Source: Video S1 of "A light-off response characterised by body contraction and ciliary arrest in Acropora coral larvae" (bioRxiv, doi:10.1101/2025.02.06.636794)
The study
The authors film planula larvae of the coral Acropora millepora, 5 to 7 days after fertilisation, and test what they do when white light is switched on and off. Methods include tracking of free-swimming larvae and close imaging of tethered ones.

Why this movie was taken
It is one batch (#3) of the horizontal free-swimming assay. Untreated larvae (10-15 per batch) swim in a shallow seawater cuvette (20 x 9 mm, 5 mm deep). Constant infrared dark-field light makes them bright on black; there is no fluorescent marker. A white LED shines from one side, after 5 min acclimatisation to it. Four panels show the same cuvette in consecutive 90 s phases: Light ON (top left), Dark (top right), Light ON (bottom left), Dark (bottom right). Only the first panel is labelled in the first frame; whether panels play in turn is not stated. Coloured lines are tracks, one colour per larva, accumulating through each phase. Playback 10x; scale bar 1 mm.

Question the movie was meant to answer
Does the larvae's horizontal swimming (speed, path shape, direction) differ between light and dark phases, and if so how?

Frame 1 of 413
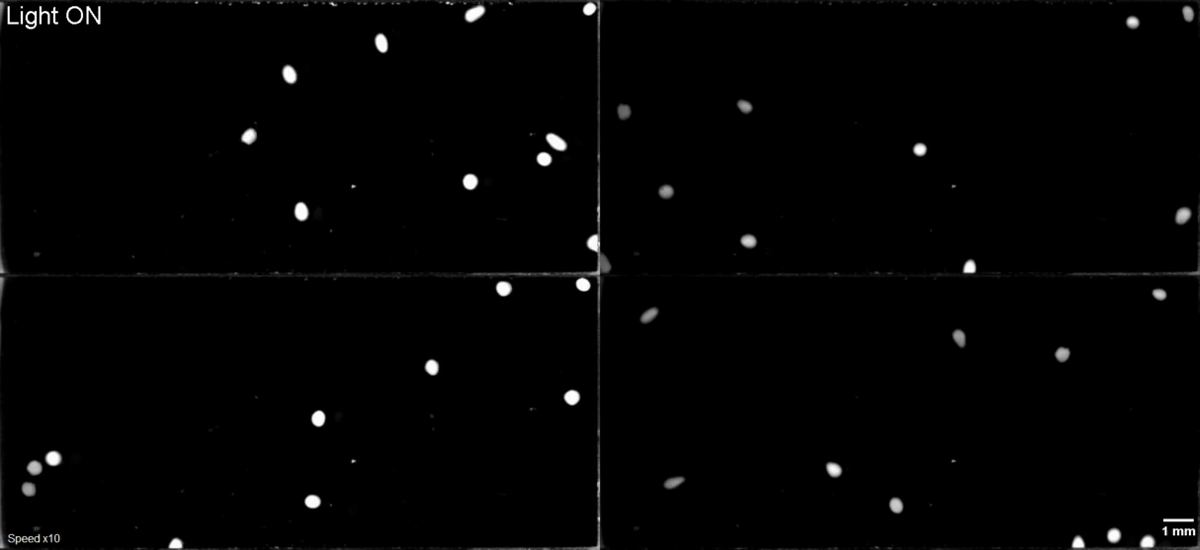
Each bright body is an *Acropora millepora* planula, a swimming larva roughly 0.5 to 0.8 mm long as seen from above. Its ectoderm carries beating cilia, and in coral planulae generally these drive the larva forward, aboral end leading, usually along a helix while it rotates about its long axis. Planulae have no eyes. Light is probably detected by opsin-bearing cells: *A. millepora* planulae express several opsins, some blue-sensitive and able to raise cAMP (PMC9884665), and a diffuse nerve net is a possible route to the cilia. Adjusting the beat could change speed, while uneven beating or body bending could change heading. For a larva that must eventually settle, such responses could help it find a suitable depth or shade. Alternating light and dark in the same batch tests whether illumination changes speed, turning or direction relative to the lamp.

Ten larvae are visible in each phase, well separated, with no tracks yet, so swimming cannot be judged. Some are oval and others nearly round. The round ones may be tilted toward the camera or shortened by contraction, and a still view cannot say which. After acclimatisation to light, the first group is absent from about two-fifths of the cuvette's length. That might reflect phototaxis, but the lamp's side is unknown and ten animals could cluster by chance. Dimmer larvae in darkness probably reflect lost white-light scatter rather than physiology.

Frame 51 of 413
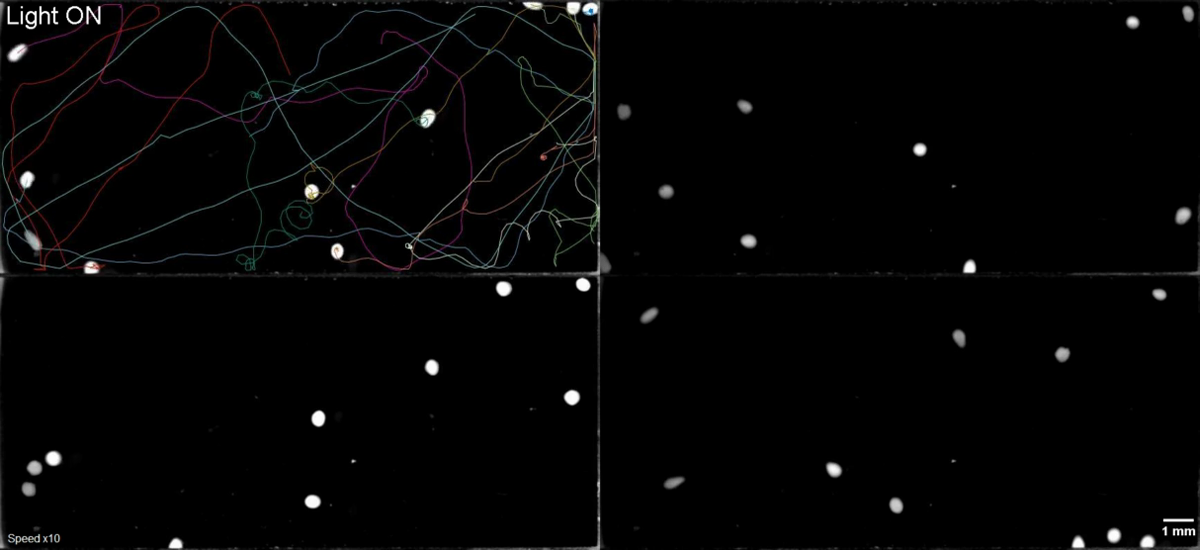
Under light, most planulae swim actively, probably on steady ciliary thrust, while turning differs widely between individuals. One crosses about 14 mm of the cuvette almost straight in the first eight frames, roughly 1.8 mm/s at about one second per frame; *Acropora tenuis* larvae under steady white light average 1.96 mm/s (PMC7572417). Others make broad arcs, and one alternates tight coils with straighter runs, as if its steering bias switches.

A round planula near one end stays on its spot for about 20 frames, then leaves as an oval swimmer. Steady vertical swimming is a poor explanation, because a vigorous larva would cross the 5 mm depth in a few seconds unless it pressed against the surface or floor. A pausing, contracted larva that lengthens as it restarts would look the same. Another swims to mid-cuvette and then circles there, and one in a corner never leaves.

Planulae quickly enter the initially empty half, and four are near its far end now, which weakens the idea of sustained phototaxis away from that end. Many turns occur at walls, so confinement also shapes the paths. Only this phase is running, so its effect cannot yet be compared with darkness.

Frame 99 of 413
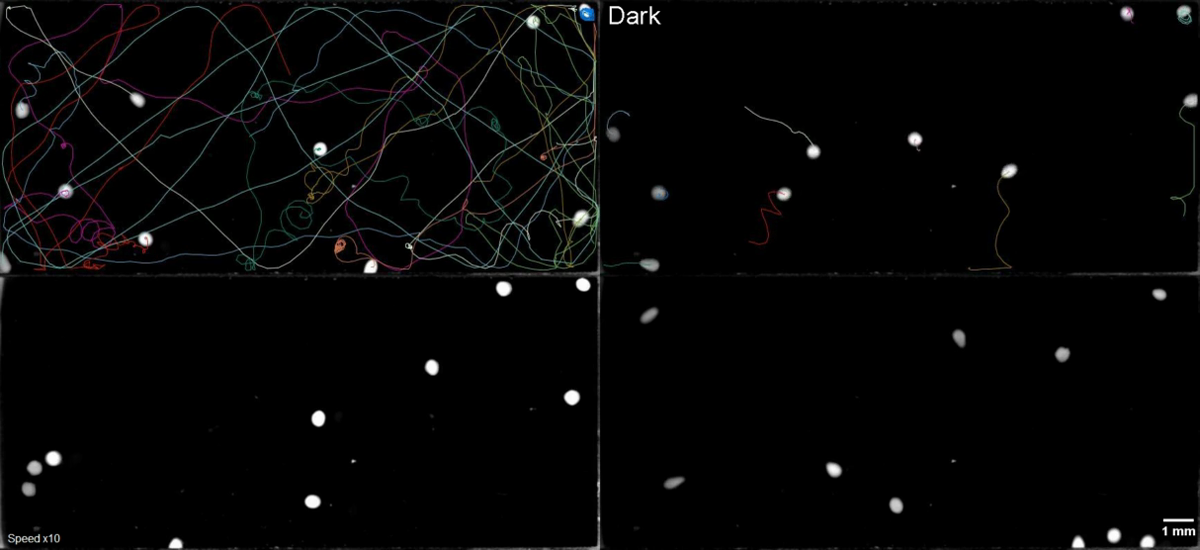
The same ten planulae have now passed from light into darkness: each larva's last position under light matches a starting position in the dark, so individuals can be followed across the switch. They end the light phase spread five and five between the cuvette's halves, further evidence against a strong pull toward or away from the lamp in this batch.

Under light, individuals kept alternating modes. One coiled near mid-cuvette for about 35 frames before looping off to a wall, while another broke its coils with a wavering run. This is probably changing steering bias, or pausing and restarting. Slow spells also became common before the switch: in the last five or so light frames about half the batch barely moved, while others still ran or looped.

In the first seconds of darkness there is no group-wide arrest. The former coiler leaves the wall for open water, another larva zigzags, and about half make little headway. Four of these, in a corner, near it along the wall, at mid-cuvette and toward the far end, were already nearly stationary before the lamp went off, so darkness need not explain them. The dark tracks are too short for a speed comparison.

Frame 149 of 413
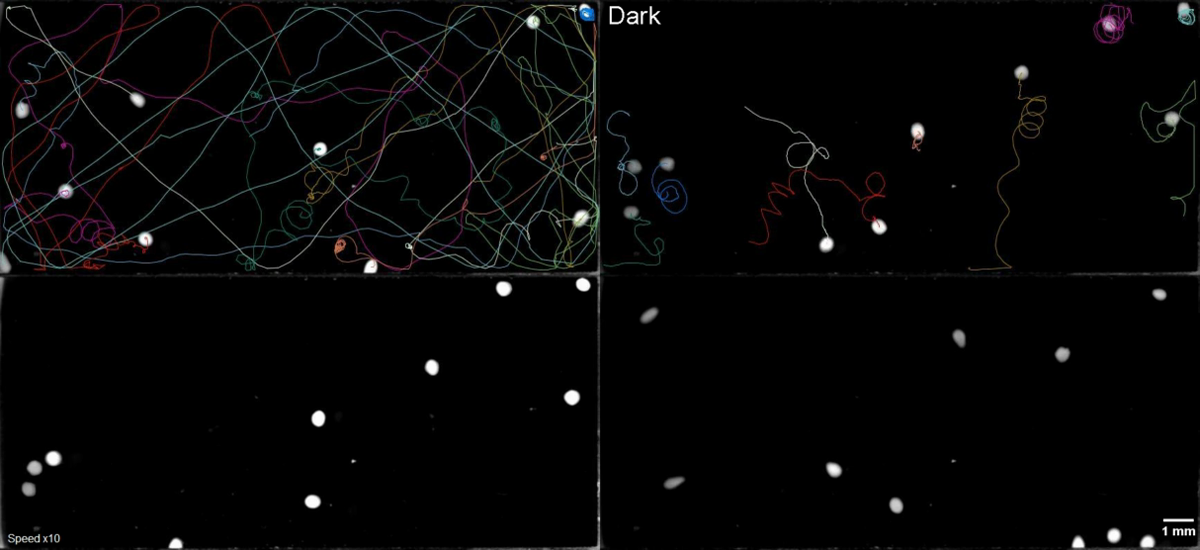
In darkness the planulae keep swimming but cover far less ground, in curled paths. Since the previous note all ten have ended within about 3.5 mm of where they were, whereas one under light covered about 14 mm in eight frames. Speed and path shape both contribute: the batch now averages about 0.13 mm/s along its paths, against roughly 0.5 mm/s under light. One larva made a wavy run, several coils about 0.7 mm wide, then only crept. Another looped, ran on and slowed, while one circled near a wall. The mid-cuvette and corner larvae still barely leave their spots.

Losing light probably lowers ciliary thrust and leaves steering bias less corrected, which would trap larvae locally. Most larvae now look round. Tilting could do that, but contraction is at least as likely: tethered larvae in this study shorten into a ball within tens of seconds of dimming, and their cilia can stop. In *Acropora tenuis*, too, a sudden light drop slows swimming, reaching a minimum after 30 to 40 s (PMC7572417). Headings show no shared direction. Fatigue or time in the cuvette remains possible until light returns, and a recovery would argue for a reversible light response.

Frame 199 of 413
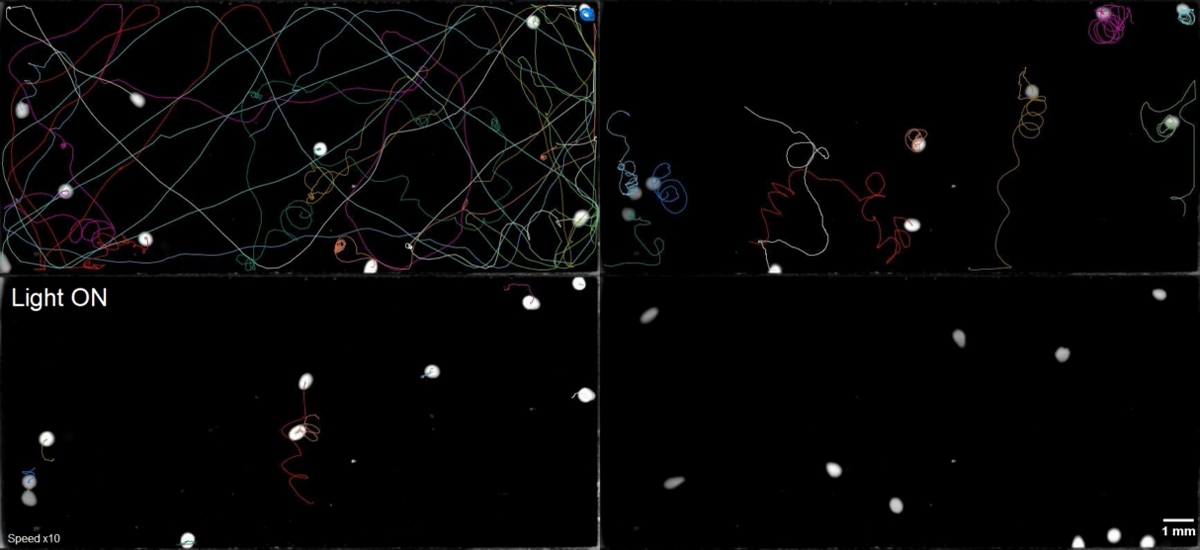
Local looping persisted to the end of darkness: over its last 30 or so frames every planula finished within about 2 mm of where it had been, although one added several millimetres of zigzags. The mid-cuvette larva, nearly stationary since the first light phase, began circling, so its cilia can still propel it.

Light has now returned to the same ten animals, again starting where they stopped. Recovery is uneven rather than immediate. One larva has travelled about 4 mm net along a wavering path, while the mid-cuvette larva makes tight loops and now looks oval. Most of the rest have moved a millimetre or less, several still round, with no shared heading.

So light probably does not act as an instant on-switch for horizontal travel. Ciliary drive may recover gradually, or steeply tilted larvae may first need to level out. After roughly 18 frames, the one long run hints at reversibility, but fatigue is not excluded.

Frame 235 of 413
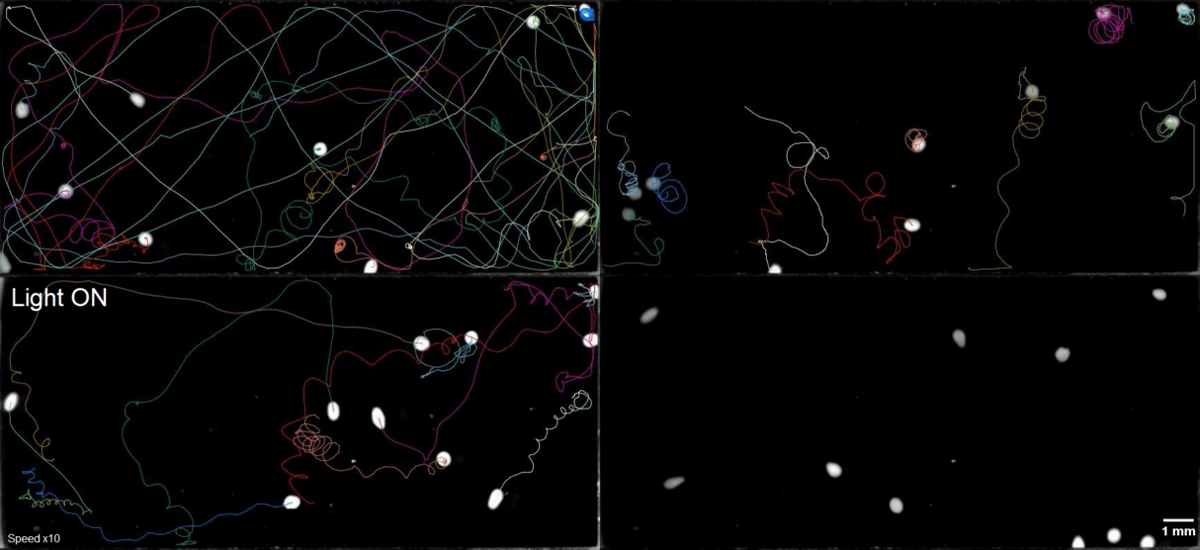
Light has now restored long-range swimming in most of the batch, so the dark-phase confinement was largely reversible, and fatigue or time in the cuvette no longer explains it well. Eight of the ten planulae have left their local patches. One reached a wall and then crossed about 12 mm in 12 frames, while the corner larva and one looping in open water stay local.

The change came larva by larva, mostly about 30 to 50 frames after light returned, with the earliest near 25. In several, tight coils opened into waves and then straighter runs, and more bodies now look oval. Contracted larvae lengthening again as ciliary thrust recovers would give that sequence, and tethered larvae in this study do re-extend under light; helical swimmers tipping from steep to level, or weaker turning bias, could also stretch coils into waves. The lag suggests slow modulation, perhaps through second messengers or neuropeptides, rather than a fast reflex.

Runs go both ways along the cuvette, so this resembles a change in activity more than steering relative to the lamp. *Acropora tenuis* larvae likewise show no directed movement relative to the light source (PMC7572417).

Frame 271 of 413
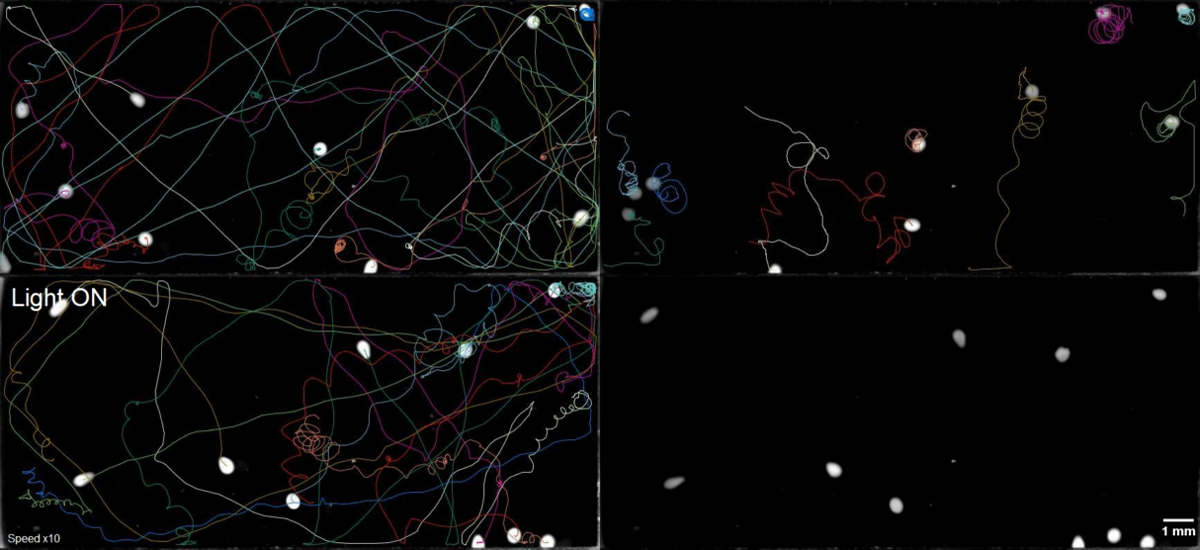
Under light, nearly the whole batch has now returned to long-range swimming, averaging about 0.65 mm/s along its paths, so the response is widespread but differs in lag. The larva that was looping in open water has broken away through waves to a wall and then back across mid-cuvette. The corner larva is the exception: it has only coiled about 1 mm out along the wall. Another ran about 7 mm in six frames, a pace consistent with vigorous ciliary propulsion.

Light does not hold every larva in this state. Some interrupt runs with tight knots of turning, and two that had travelled earlier have sat almost still at one wall for the last six or so frames. Light probably makes long runs more likely rather than abolishing the slow, coiling mode.

Around frame 247 all ten were briefly in the same half of the cuvette. They did not stay: three now swim well inside the other half and a fourth is at the midline, as expected if back-and-forth runs coincided rather than if the lamp held them there.

Positions now nearly match the starting points of the last dark phase, so light is about to end. A second collapse into local loops would strongly support a reversible light response.

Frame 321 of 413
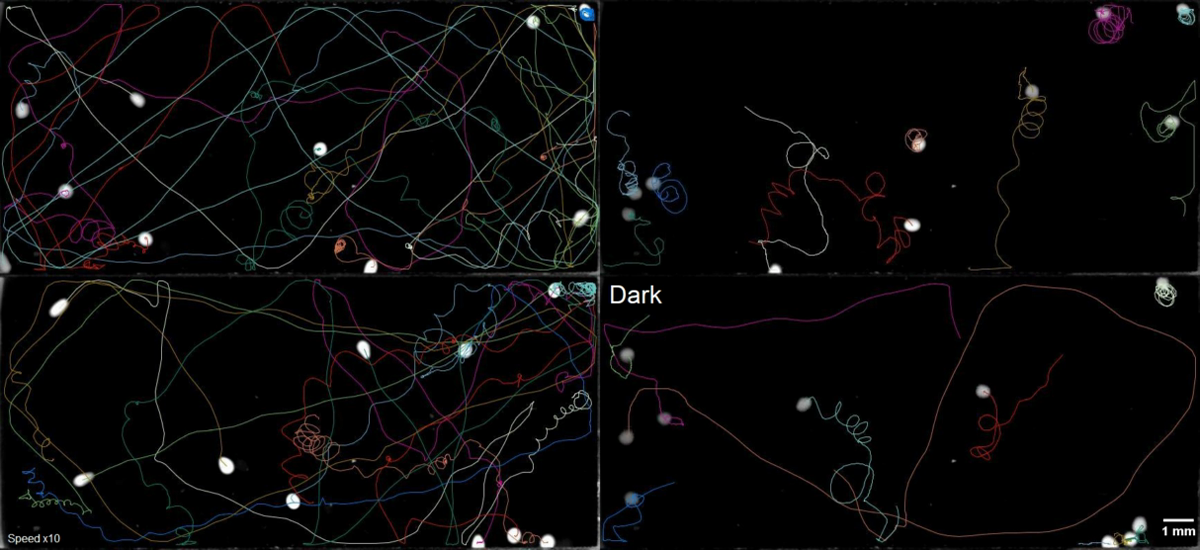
With light gone again, the batch collapses a second time from long-range swimming into local looping, now mostly in animals that were travelling just beforehand, which strongly supports a reversible light response.

The collapse is again staggered. One larva runs about 10 mm, mostly along a wall, in its first eight frames, then slows to a short hook. Another breaks its waves into loops within about 15 frames, and a third makes one wide circle before coiling tightly. The last to change tours nearly the whole cuvette at over 1 mm per frame for about 27 frames, then falls to roughly a fifth of that pace. Such delays suggest that swimming state decays slowly after light loss, rather than all cilia stopping at the switch. Tethered larvae in this study lose their ciliary beat anywhere from a few seconds to over 40 s after dimming, a comparable spread.

Several oval swimmers become round as they slow. Contraction probably contributes, because tethered larvae ball up after dimming and round bodies here look slightly wider than the short axis of ovals, which pure tilting would not produce. Larvae slow at both ends of the cuvette, with no shared heading. Three near one corner barely moved, but two of them had already parked at the wall under light, so darkness need not explain them.

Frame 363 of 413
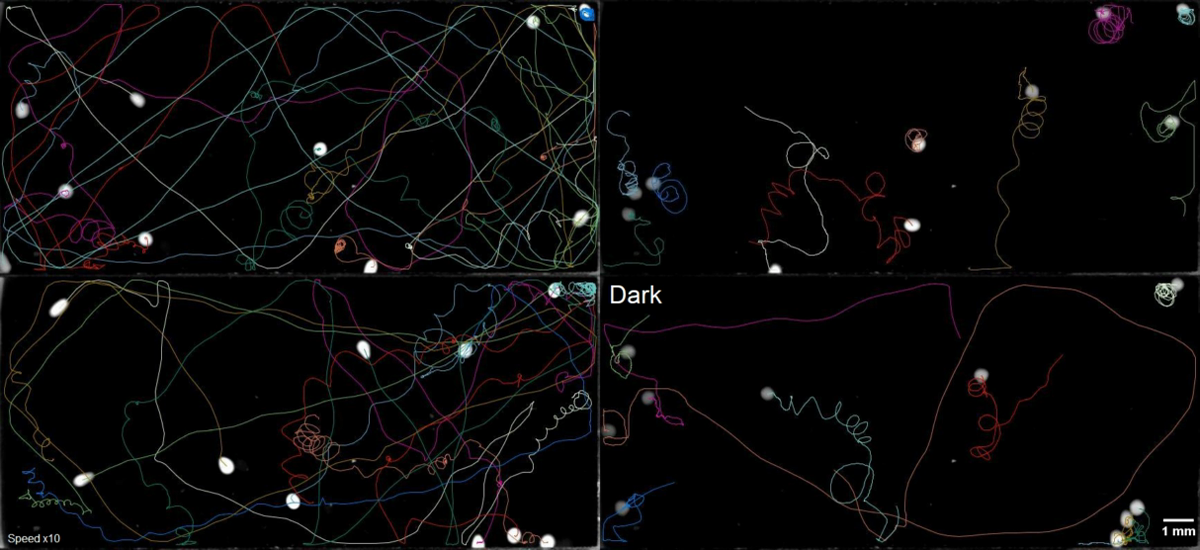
The batch has settled into the low-travel dark state, averaging about 0.05 mm/s: all ten planulae finish within about 1.3 mm of where they were 42 frames ago, a distance a vigorous swimmer under light covers in about a frame. Some cilia must still beat, because several larvae still loop, hook and reverse. The stillest could have partly or fully arrested cilia, as tethered larvae in this study do after dimming, and their creep could be drift. The former cuvette-long tourer now hooks off the end wall and back within a millimetre, and the corner trio edges up to a millimetre out.

One larva's coils have opened into shallow waves without any gain in speed. Straightening and speed can therefore separate, which suggests weaker thrust. Nearly all bodies now look round. Tilt alone struggles to explain this because, at light-phase pace, a vertical swimmer would cross the 5 mm depth in a few seconds and then have to press against the surface or floor. Contracted, weakly beating larvae fit better. In this study's vertical assay many larvae near the bottom float slowly upward in the dark, a movement this top view cannot show.

Headings remain unshared, so the repeated dark effect still fits a change in activity better than steering.

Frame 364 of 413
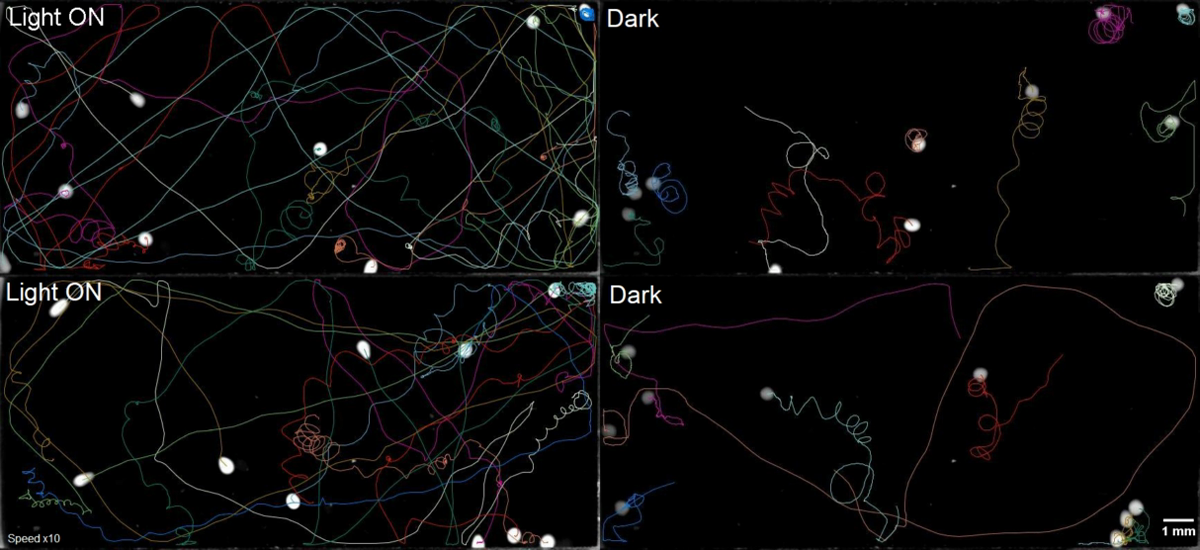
The planulae did not visibly move in this step. All four phases now carry their labels together, so the fourth phase has probably ended and this is a held summary. The stillness should not be read as ciliary arrest.

The completed tracks show the batch switching twice between long-range travel under light and mostly local looping in darkness. Four 90 s phases in about 363 frames make each frame roughly one second, so most larvae took about 30 to 50 s to resume travel after light returned. That pace suits slow modulation of ciliary drive, body length or steering better than a fast reflex.

The lag probably also explains why the second light phase is less densely crossed than the first, which followed five minutes of acclimatisation. Likewise, the long dark runs came early, as if the light state decayed gradually. *Acropora tenuis* shows a similar delayed slowing after a light drop, a step-down photophobic response from which it later recovers while the light stays low (PMC7572417). No such recovery appears here within 90 s, so these dark phases are too short to tell a transient response from sustained photokinesis. Light runs go both ways along the cuvette, although ten larvae seen from above cannot exclude weak phototaxis or vertical swimming.

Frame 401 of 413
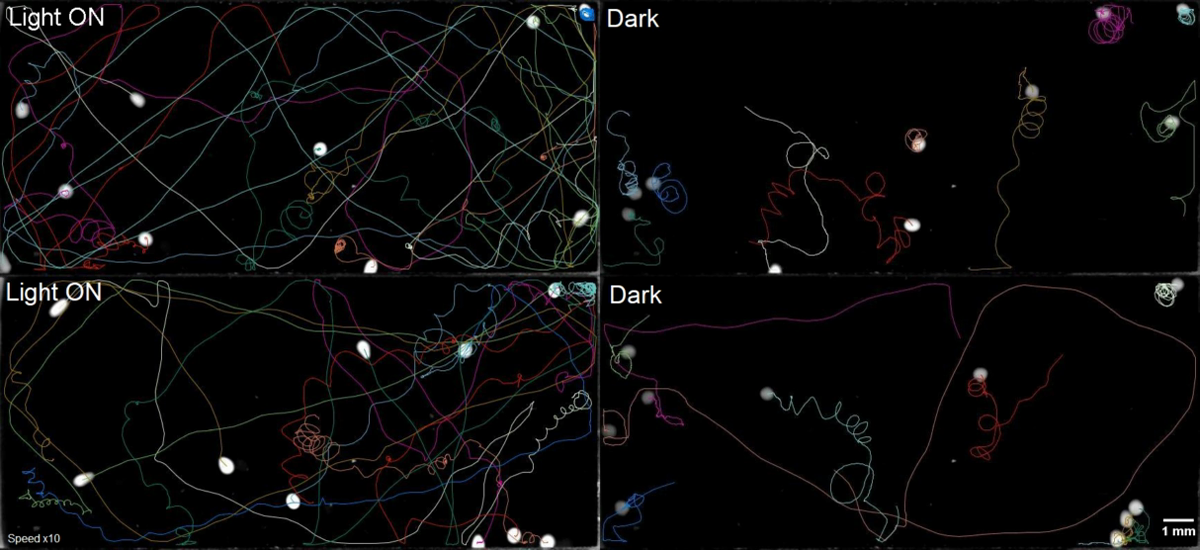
No planula moves during these 37 frames, and no track lengthens in any phase. Even the slow larvae in the dark crept and looped visibly over a similar span earlier, so this confirms that the frame is a held summary and adds nothing about the animals' physiology.

The batch's answer therefore stands: light and darkness reversibly shift these larvae between long-range travel and local looping, with a lag that differs between individuals. At the end points, roughly a third to a half of the larvae in the light phases are oval, whereas nearly all in the dark phases look round. Contraction in the dark probably accounts for part of this, since tethered larvae in this study ball up after dimming; a steeper posture could add to it.

What remains unresolved is how much each effector contributes. Reduced ciliary thrust or arrest, contraction, stronger turning bias and tilting could each shorten horizontal travel, and probably more than one acts. Filming cilia and body length together in free larvae from the top and the side could separate them.

